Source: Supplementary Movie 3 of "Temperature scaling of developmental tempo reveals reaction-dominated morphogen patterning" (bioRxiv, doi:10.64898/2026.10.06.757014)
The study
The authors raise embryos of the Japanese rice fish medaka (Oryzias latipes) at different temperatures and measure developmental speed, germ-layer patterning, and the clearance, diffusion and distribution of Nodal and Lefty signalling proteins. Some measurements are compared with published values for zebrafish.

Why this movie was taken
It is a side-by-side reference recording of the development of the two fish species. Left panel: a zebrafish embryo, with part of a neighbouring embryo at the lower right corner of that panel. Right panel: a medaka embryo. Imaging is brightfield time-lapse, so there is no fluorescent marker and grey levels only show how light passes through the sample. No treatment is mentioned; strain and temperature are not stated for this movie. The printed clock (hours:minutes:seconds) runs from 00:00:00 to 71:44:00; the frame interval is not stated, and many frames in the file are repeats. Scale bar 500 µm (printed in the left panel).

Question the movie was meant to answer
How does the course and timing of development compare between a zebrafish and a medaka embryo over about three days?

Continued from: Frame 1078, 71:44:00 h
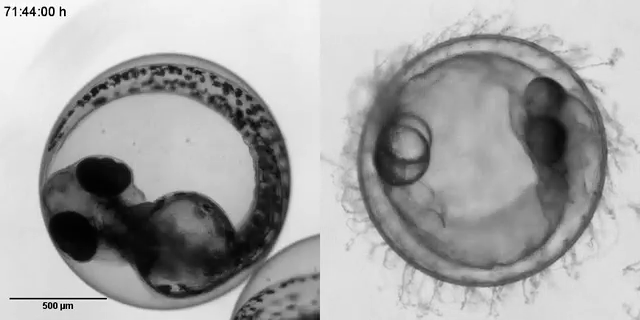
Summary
Both fish cleave a small cell cap on an undivided yolk, then build an axis that wraps around it. The zebrafish was in early cleavage at 0:00 (probably four cells), spread its blastoderm by 3:20, formed an axis by 9:52–13:12, lifted its tail bud from 16:16 and showed chevron somites by 19:12. Its eyes had darkened by 37:12, and neural crest-type melanophores spread and lined up in rows. Frequent refolding suggests working muscle; it never hatched.

The medaka first sorted its contents: oil droplets gathered opposite a cell cap that bulged by 1:52–2:00 and divided into cells by 2:16–2:56. Its blastoderm probably thinned and spread from about 10 h, a faint axial line appeared at 19:44 and was a continuous band by 24:32, and a head with optic bulges was clear by 34:08. A tail may have begun to lift at 52:48 and probably projected freely by 59:20–61:20. The eyes enlarged beside the brain, and a probable pericardial space opened. The egg rolled repeatedly, hiding detail; somites and firm eye pigment were never established.

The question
The movie answers this partly. The order of events is shared, but the medaka is clearly slower here. It probably began only two to three hours behind in cleavage. A visible axis came roughly 10–12 h later (9:52–13:12 against 19:44–24:32), and a projecting tail some 36–43 h later (16:16 against 52:48–59:20). Eye pigment was at least 34 h behind: zebrafish eyes were dark by 37:12, whereas medaka eyes remained uncertain at 71:44. A lag that grows from cleavage to axis to tail suggests slower tempo, not merely a later start. The 40:16 and 71:44 frames show the contrast best. With one main embryo per species, unstated temperatures, a faint first axis and rolling views, no precise rate or species-only cause follows.

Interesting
First, medaka oil fuses in phases: about ten globules at 6:40, still about nine at 37:28, then four at 44:16, three by 49:20–51:44 and two from 52:00, unchanged to 71:44. Cytoskeletal or membrane barriers might control fusion. I am fairly confident of the decline, less of exact counts. Imaging labelled lipid in immobilised eggs, with and without microtubule drugs, would test this.

Second, the medaka egg rocks and returns (53:12–53:20, 61:20–62:08, 69:20–70:32), and between 62:56 and 63:12 its tail sweeps about 200 µm while the head moves less than 10 µm per view. Early muscle is the likeliest cause of the tail swing, and it or yolk-layer contractions may drive the rocking. The motion is certain, its cause is not. Fast imaging with an anaesthetic that blocks nerve-driven movement, or calcium reporters in each tissue, would separate them.

Third, the zebrafish displaces its chorion more and more: hardly at all before 22 h, about 50 µm by 45 h, about 200 µm from 65:30 and almost 300 µm at 70:56. It remains unhatched. Thrusting may be insufficient until enzymes soften the shell. The growth in displacement is measured, though the neighbouring embryo may add to it; confidence in the hatching explanation is low, because hatching time varies. Longer filming of isolated eggs with hatching-enzyme inhibition and paralysis would test it.

